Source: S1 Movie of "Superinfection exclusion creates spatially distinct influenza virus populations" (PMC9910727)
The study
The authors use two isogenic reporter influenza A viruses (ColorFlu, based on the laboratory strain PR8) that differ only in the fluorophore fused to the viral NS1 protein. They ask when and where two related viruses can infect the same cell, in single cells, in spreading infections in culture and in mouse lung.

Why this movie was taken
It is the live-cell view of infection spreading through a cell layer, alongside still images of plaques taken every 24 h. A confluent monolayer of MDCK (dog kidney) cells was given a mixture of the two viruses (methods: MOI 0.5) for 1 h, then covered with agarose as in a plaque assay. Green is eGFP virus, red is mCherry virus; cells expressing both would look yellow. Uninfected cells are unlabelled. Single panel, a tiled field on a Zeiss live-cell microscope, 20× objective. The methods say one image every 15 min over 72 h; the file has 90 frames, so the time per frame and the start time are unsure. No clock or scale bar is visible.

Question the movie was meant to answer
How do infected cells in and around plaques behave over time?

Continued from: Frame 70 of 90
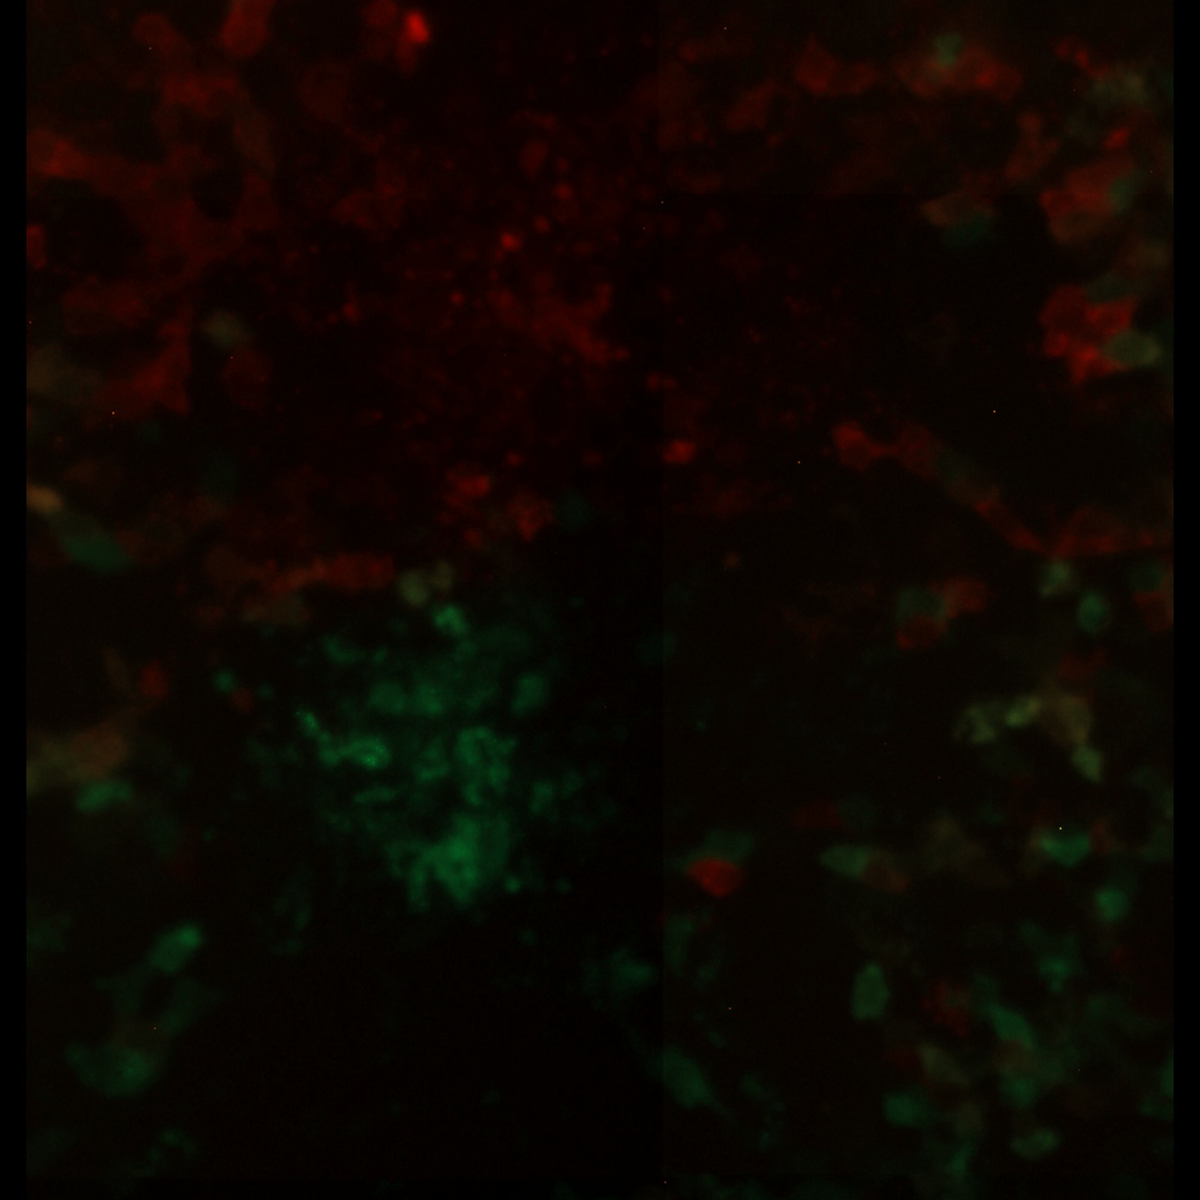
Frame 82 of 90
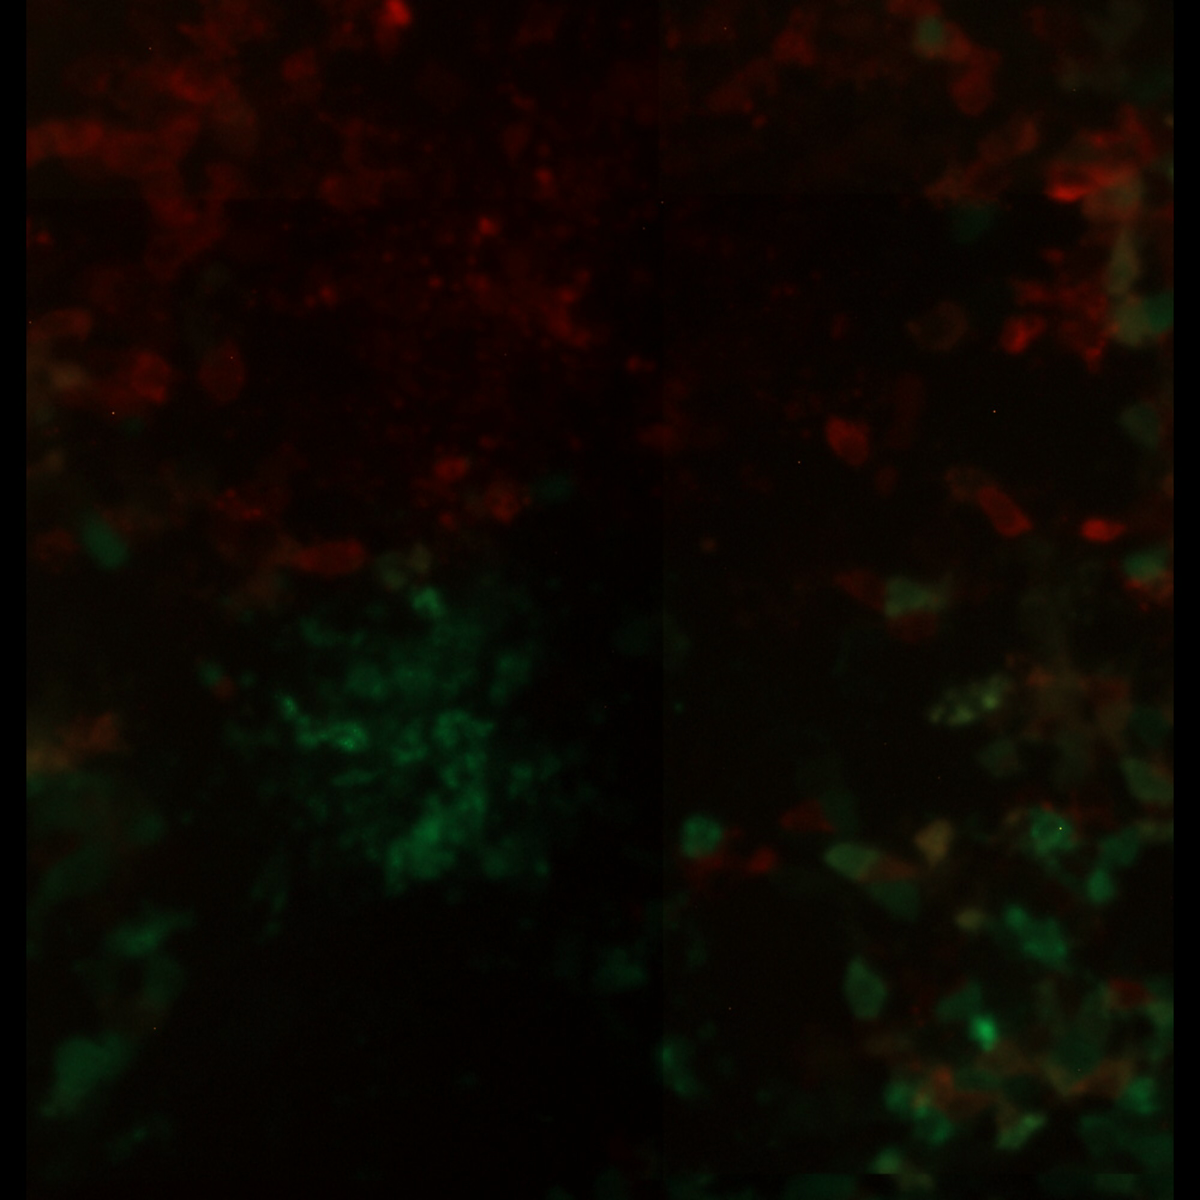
The second-wave cells are now starting to die too, while fresh cells light up among them. The chain across the dark region stays whole at first, then parts at its eGFP-tinged middle. Its ends draw into a rounded cell, a short rod and a bright compact body, as expected when infected cells contract and lose contacts. On the outer flank, a sheet-like mCherry-positive cluster breaks into lobes, probably apoptotic blebs, and its core then loses about a third of its signal, while mixed-signal cells beside it brighten.

The double-positive cell that had speckled remains a clump of bright beads, and its mixed-signal companions pass their peak and lose roughly two-fifths or more of their reporter, so sharing viruses does not spare these cells. The long-lived mCherry-only cell collapses into ragged pieces within one frame, about midway through the interval; its eGFP-positive neighbour later becomes rounder and brighter, and neither visibly acquired the other's reporter.

A faint mCherry ring, probably cytoplasm around a dimmer nucleus, slowly emerges in the dark region, so at least some unlabelled cells there were alive. Below the double-positive group, mCherry-positive strands brighten among crowded eGFP-positive cells, extending the mosaic. The contact-zone double-positive cell persists, though dimmer.

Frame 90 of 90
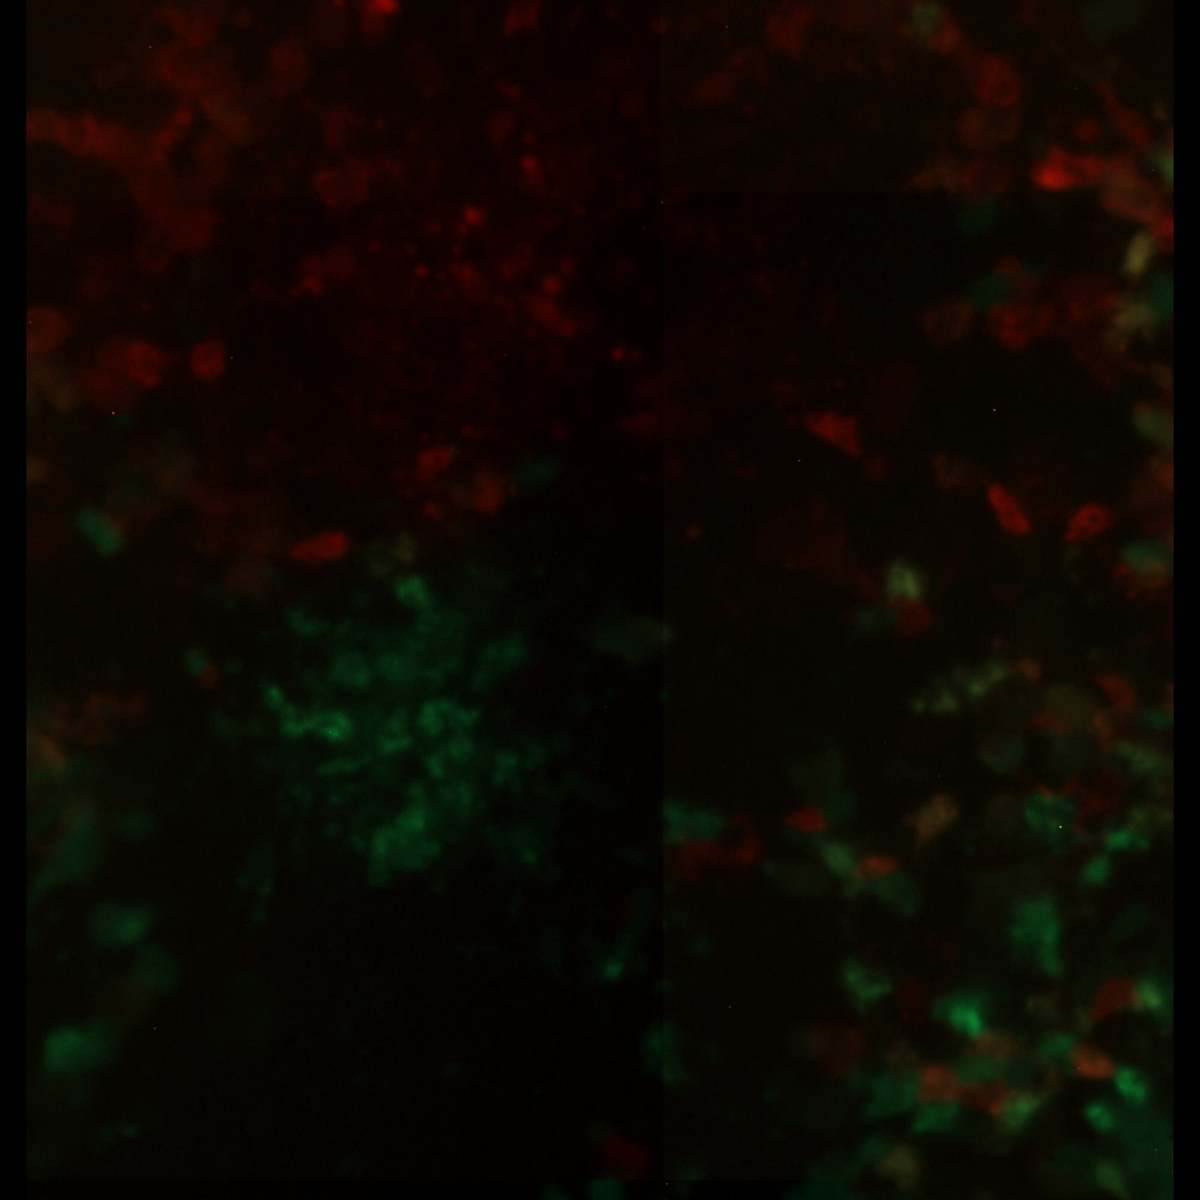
The second wave is still gaining and losing cells as the movie ends, while the original foci stay as lacy remnants. In the dark region, one mainly eGFP-positive cell, with some mCherry, slowly emerges beside the eGFP focus and an mCherry-positive cell appears below it, so unlabelled cells there were probably alive and only lately infected.

At the outer front, a broad cell with both signals contracts within a frame or two into a compact, brighter body and stays so. Another, at the flank, narrows and brightens more gradually. Both are probably rounding up, which would concentrate reporter without new expression. The speckled double-positive group draws out into a beaded string, fitting fragmentation.

The bright body left by the chain opens into a ring-shaped cell, so it had rounded without dying. The lobed mCherry cluster goes the other way: one lobe pair re-forms a smooth body, but the core keeps dimming into a diffuse patch, fitting death with reporter leakage, and an eGFP-positive cell lights up at its edge. In the mosaic, mCherry strands resolve into discrete cells among eGFP-positive ones. Most cells there still look single-virus beside a sizable minority of shared ones. That fits exclusion cell by cell, with coinfection where both viruses arrive close together, but sparse virus alone would also leave many cells with one virus, and the movie cannot show entry times.

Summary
Influenza virus enters a cell, its genome is transcribed in the nucleus, NS1-reporter accumulates, and new virions bud onto neighbours before the cell dies. Agarose keeps most spread local. Times are frame numbers: the 89 intervals span about 22 h at 15 min per frame, or about 71 h if the file covers the full 72 h.

At frame 1, an mCherry focus and an eGFP focus, each probably founded by one virus, were already established. By about frame 16 each had roughly doubled its labelled area as neighbours switched on NS1, and they met along a narrow strip with a few dim double-positive cells; growth then levelled off. Meanwhile older cells rounded, fragmented or detached, and gaps closed and reopened. From about frame 23 bright cells were lost faster than they were replaced, and by frames 37–46 the foci were lacy. From about frame 50 outlying cells brightened, forming by frames 70–90 a mosaic of eGFP-only, mCherry-only and double-positive cells. Part of this mosaic may come from plaques outside the field, because it is densest at the edge.

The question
Partly answered. Behaviour is clear: infected cells first express NS1 in an expanding focus (frames 1–16), many then round, break up or fade, leaving remnants (frames 22–46), and infection continues in surrounding cells (frames 50–90), some of which die in turn. Where the foci meet, neither virus visibly takes over the other's interior, and apparent coinfection stays in a strip one or two cells wide (frames 10–30). In the later mosaic, single-virus cells lie beside each other with a sizable minority of double-positive cells (frames 66–90). This fits superinfection exclusion, which in MDCK cells is clear 6 h after a first PR8 infection and depends on active viral replication complexes (PMC6212824), but does not prove it. Neuraminidase from infected cells also strips receptors from uninfected neighbours (PMC10294670), which could limit sharing where the foci meet. The movie shows expression, not entry. Blur can mimic overlap, weak second reporters may be missed, and dying cells could not support a second virus.

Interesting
1. Double-positive cells seem commoner in the outer mosaic (about a third to two-fifths of bright spots, frames 66–90, an upper bound because glow overlaps) than in the original foci (under a tenth, frames 10–30). Two viruses arriving at low density may enter within the permissive window, or one coinfected cell may pass both on. One double-positive cell became visible near frame 44 and mixed neighbours 10–12 frames later. That delay is long enough for a viral cycle only if frames are nearer 48 than 15 min apart. Moderately sure of the pattern, unsure of the cause. Test by counting segmented cells per region and sequencing barcoded viruses.

2. A dark belt separates the eGFP remnant from the outer mosaic, yet a few cells light up inside it late (frames 76–90). It may combine cleared sheet with surviving cells that were infected late, protected, or infected without NS1 expression. Low confidence. Test with a nuclear or membrane label, viral RNA FISH and interferon-response staining.

3. Infected cells differ in lifespan: an mCherry-only cell at the far margin of the eGFP focus persisted from about frames 24–30 until it collapsed between frames 76 and 77, while the mCherry-only cell touching it broke up near frame 30. It may have been infected later or resisted death. Fairly sure of its persistence, not of the reason. Test by tracking expression onset to death with a caspase reporter.

